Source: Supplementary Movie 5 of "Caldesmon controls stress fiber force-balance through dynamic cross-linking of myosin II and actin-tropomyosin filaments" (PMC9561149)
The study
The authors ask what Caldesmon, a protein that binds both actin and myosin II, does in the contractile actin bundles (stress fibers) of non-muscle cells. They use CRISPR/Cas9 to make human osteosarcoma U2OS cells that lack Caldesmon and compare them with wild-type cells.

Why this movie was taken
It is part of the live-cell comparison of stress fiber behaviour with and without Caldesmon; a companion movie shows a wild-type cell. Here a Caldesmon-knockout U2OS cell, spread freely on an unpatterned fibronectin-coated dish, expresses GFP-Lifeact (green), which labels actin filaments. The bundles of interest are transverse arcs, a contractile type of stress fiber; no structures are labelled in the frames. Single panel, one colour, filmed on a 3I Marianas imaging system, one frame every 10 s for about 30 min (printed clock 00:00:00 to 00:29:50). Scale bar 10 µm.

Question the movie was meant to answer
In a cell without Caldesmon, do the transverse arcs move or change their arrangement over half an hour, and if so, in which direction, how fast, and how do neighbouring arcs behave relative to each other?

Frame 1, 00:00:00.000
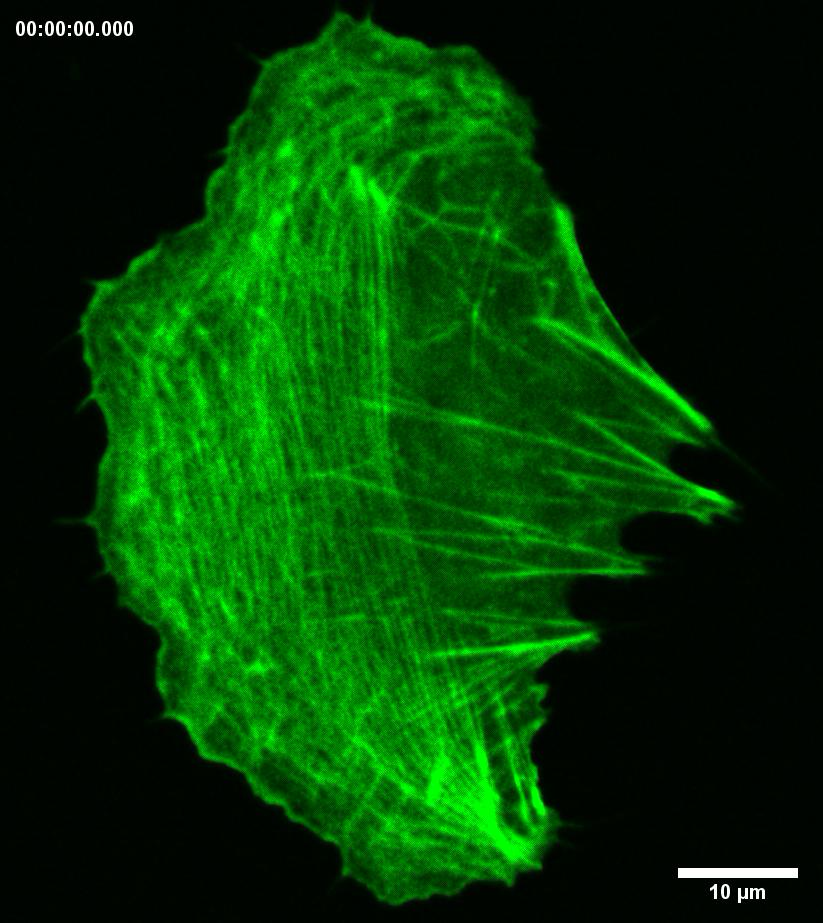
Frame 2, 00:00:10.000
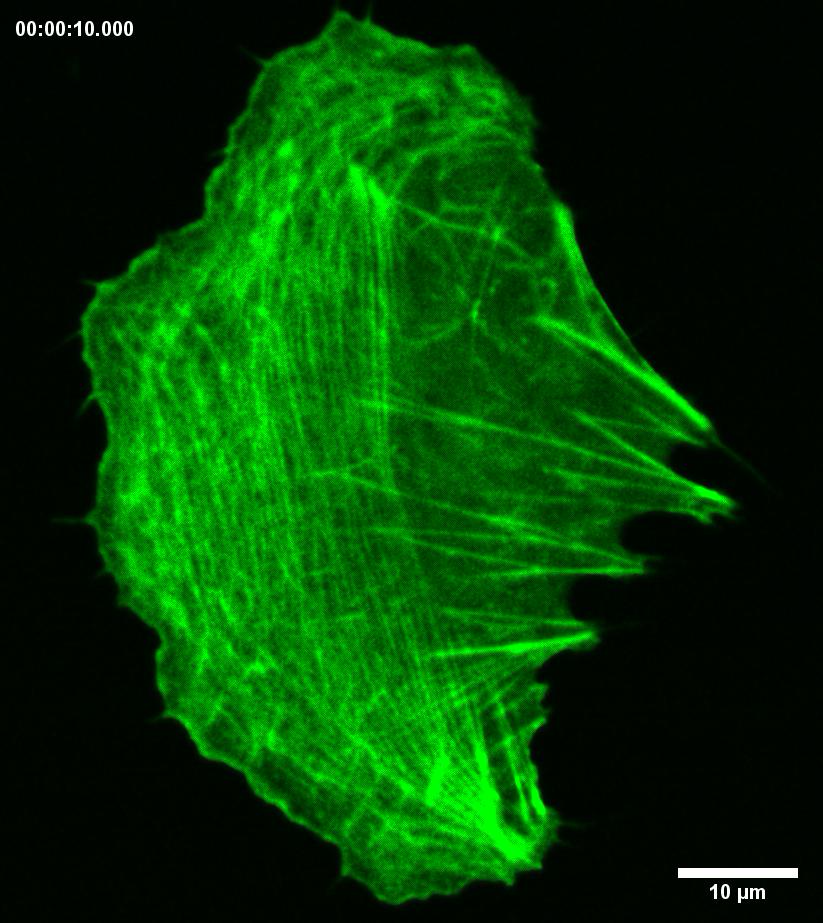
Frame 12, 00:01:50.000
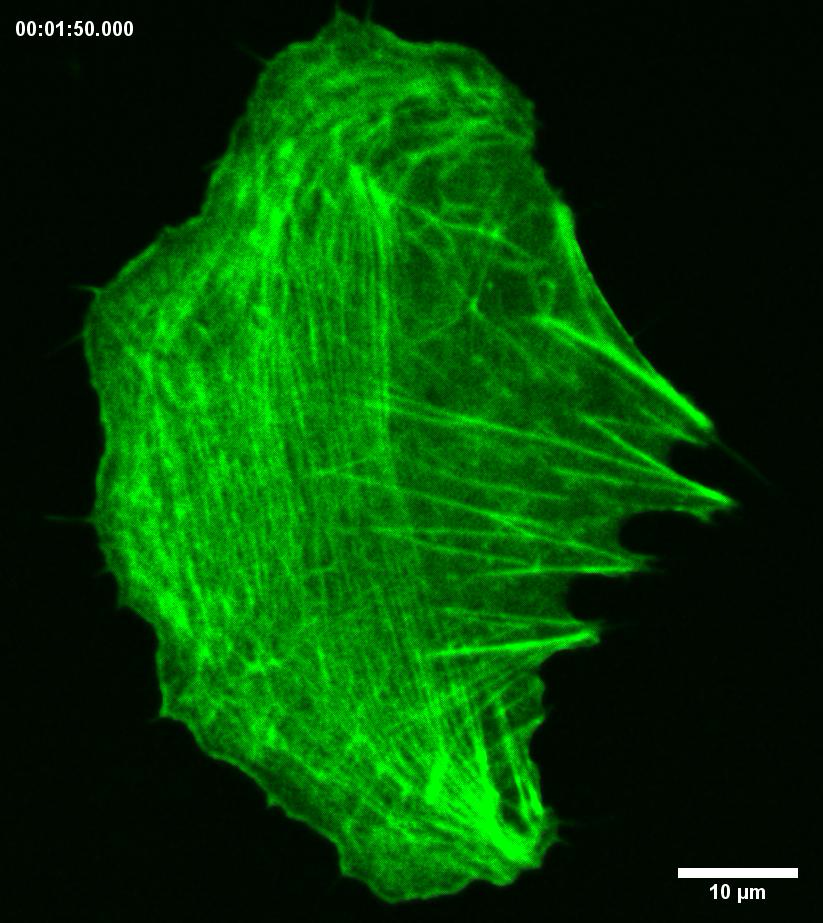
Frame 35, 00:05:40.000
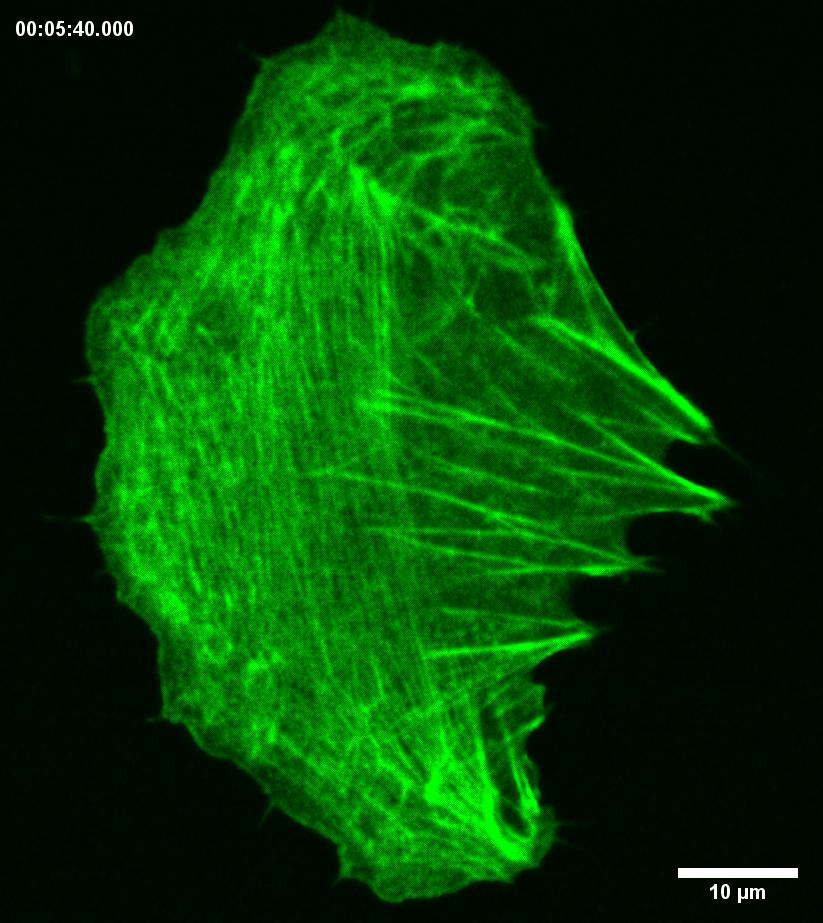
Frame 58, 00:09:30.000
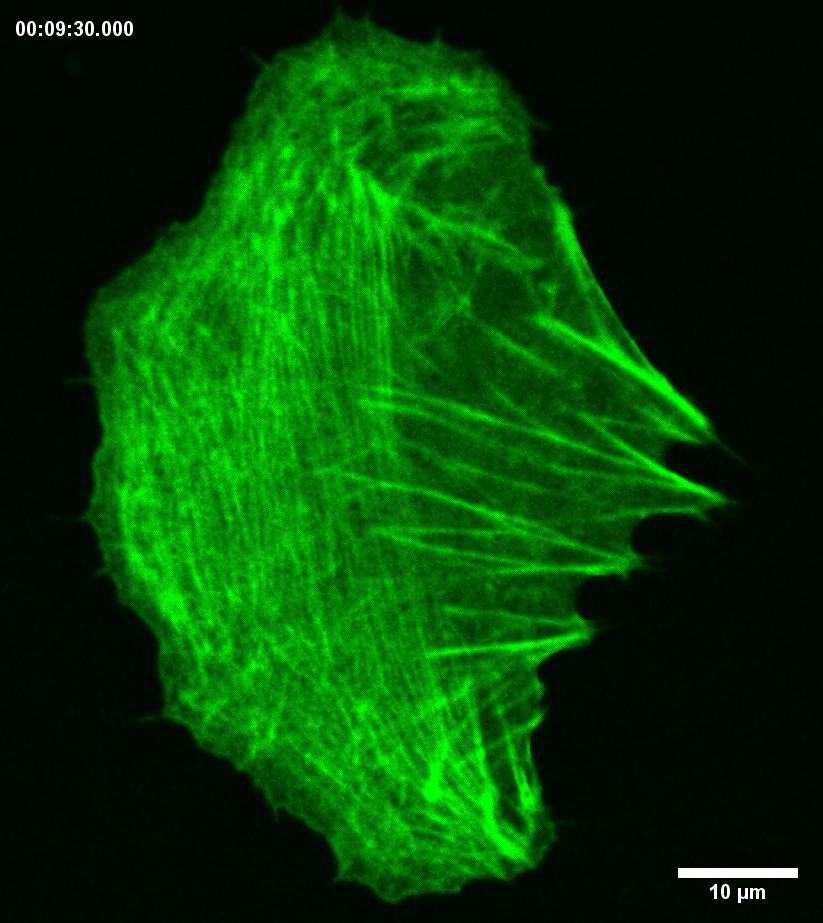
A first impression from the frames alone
Inward flow peaks in the middle of the lamella, so the outer zone is stretched while the inner zone is squeezed. The notes' displacements give about 0.02-0.06 µm/min in much of the outer lamella, 0.07-0.12 in the middle and 0.01-0.04 at the inner border. In many spread cells, flow instead slows steadily from the edge inward. If arcs leave the middle faster than outer material replaces them, either gaps must widen or new actin must be added between outer and middle arcs. The arc density shows no obvious opening there. I infer that arcs may be assembled or reinforced within the lamella rather than only delivered from the edge. The contractile drive may also sit in the middle and pull on front actin that is held back by adhesions. The notes report the squeezing at the inner border but do not follow up the matching extension farther out.

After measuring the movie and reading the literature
In one cell, actin arcs move fastest mid-lamella
In one of the two Caldesmon-lacking cells measured, contractile actin arcs move inward nearly three times faster in the middle of the broad front than just behind the edge, so outer arcs spread apart while inner ones crowd together; neither of two normal cells showed this middle peak, and why it happens was not tested.

The tests needed to explain this pattern are missing: no myosin or adhesion label, no rescue, and one freely spread Lifeact cell per genotype. The one available repeat, a second knockout cell on a circle, came out negative. The count is 1 of 2 knockout cells and 0 of 2 wild-type cells.

In this cell the first reader's observation is real. Arcs just behind the broad edge creep inward at about 0.035 µm/min, those 16-19 µm in at about 0.10, and those at the inner border at about 0.04-0.05. The middle beats the outer zone in 23 of 23 overlapping rows. The shape holds in both halves and at two lags. Known drifts added to the outer zone were recovered, and no hidden fast population appears. Removing static features narrows the contrast to about twofold, and inner slowing is weak in the central rows.

The one freely spread wild-type cell runs fastest at 4-5 µm (0.20), holds 0.12-0.15 to 15 µm, then slows to 0.02-0.03, with net compression at all depths sampled; its outermost 2-3 µm gave lower, lag-dependent values. The wild-type circle cell slows steadily inward. The knockout circle cell is slow throughout and fastest near its rim. The middle peak therefore cannot be called a knockout phenotype. It also relaxes: 0.16 early to 0.09 late, while outer arcs speed up.

The interpretation needs correcting. Outer arcs do separate: widths grow 17-20% in bands starting 6-15 µm from the edge, and inner bands narrow by about a quarter. But arcs also appear to shorten along their length. At 12-16 µm, stretch of +0.006/min is largely offset by shortening of -0.0045/min, and outer patches keep nearly constant area, x1.00-1.06. New actin in the middle is not required. It is not excluded: outer patches gain 5-11% Lifeact, within bleach-correction uncertainty.

My preferred inference is that shortening arcs in the middle and inner lamella pull a weakly contracting or restrained outer zone. Against it, shortening stays strong at 20-24 µm, where speed already falls. A transient contraction of this particular cell remains a serious rival.

The paper calls flow in this very cell 'slower and less uniform' (Supplementary Fig. 5g) and plots only pooled rates (Fig. 4d), which exceed mine for reasons I could not resolve. What is left as new is the form of the non-uniformity, in one cell. I found no such profile in the passages read, though the search was limited. Velocity maps of many wild-type, knockout and rescued cells, with myosin and paxillin labelled, would decide.

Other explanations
1. Outer speed underestimated because patches turn over in place or a static layer overlies moving arcs. Against: injection recovered, static-removed outer speed still half the middle, one correlation peak. For: static removal does raise outer speed from 0.037 to about 0.05; injection cannot test turnover anchored in place. About 15% as the full explanation; partial contribution likely.
2. Ordinary geometry or optics of a freely spread cell. Against: in the one wild-type free cell the same code gives 0.20 at 4-5 µm, a plateau of 0.12-0.15 at 6-15 µm, 0.05 at 20 and 0.02-0.03 at 23 µm, with negative divergence at every depth sampled from 3 to 22 µm. Caveat: at 2-3 µm wild-type speed is lower and depends on lag (0.00-0.12), so its profile is not strictly monotonic at the rim. One control cell cannot exclude cell-to-cell variation. About 20%.
3. A transient state of this cell, relaxing during filming. For: peak falls from 0.16 to 0.09 and outer zone speeds up; the other KO cell lacks it. About 40%, compatible with the main explanation.
4. General effect of Caldesmon loss. For: absent in 2 of 2 wild-type cells. Against: absent in the other KO cell, which moves at 0.02-0.045 µm/min, highest near its rim. About 15%.
5. Substantial arc assembly within the lamella. Not required by the area budget, not excluded. About 15%.

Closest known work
Nearest: PMC9561149 (source, opened): same cell, 'slower and less uniform' flow. New here: the form of the non-uniformity (middle peak, outer stretch balanced by along-arc shortening), in one cell.
PMC2535565 (opened, passages): fast lamellipodium and slow lamellum (0.05-2.5 µm/min) with an abrupt drop at adhesions. Same: zones of different flow. Differs: speed drops inward; no rise within the lamella in the passages read.
PMC4714978 (opened, passages): U2OS arcs fuse and gain contractility during centripetal flow. Differs: no speed-depth map in the passages read.
PMC6281606 (opened, passages): Calponin-3 loss gives uncoordinated tug-of-war of stress fibers. Differs: breakage and disorientation, not a graded profile.
PMC5705165 (abstract only): model in which contraction gives spatially graded centripetal flow; a general precedent.

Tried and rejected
Drift, duplicate frames, saturation and focus loss as causes. Static overlay and tracking bias as full explanations. A first profile run failed on array bounds and was redone. Need for new actin in the middle: rejected as a necessity after 2D area accounting; 1D accounting (integrated intensity x1.24-1.30 in stretched bands) had suggested addition because it ignores along-arc shortening. Vertical-velocity bias: a 0.06 µm/min shift was recovered as 0.060. Generality in KO: not supported by the circle cell. Missing tests that cannot be run here: more free KO and WT Lifeact cells, rescue, myosin and paxillin, photoactivated actin.

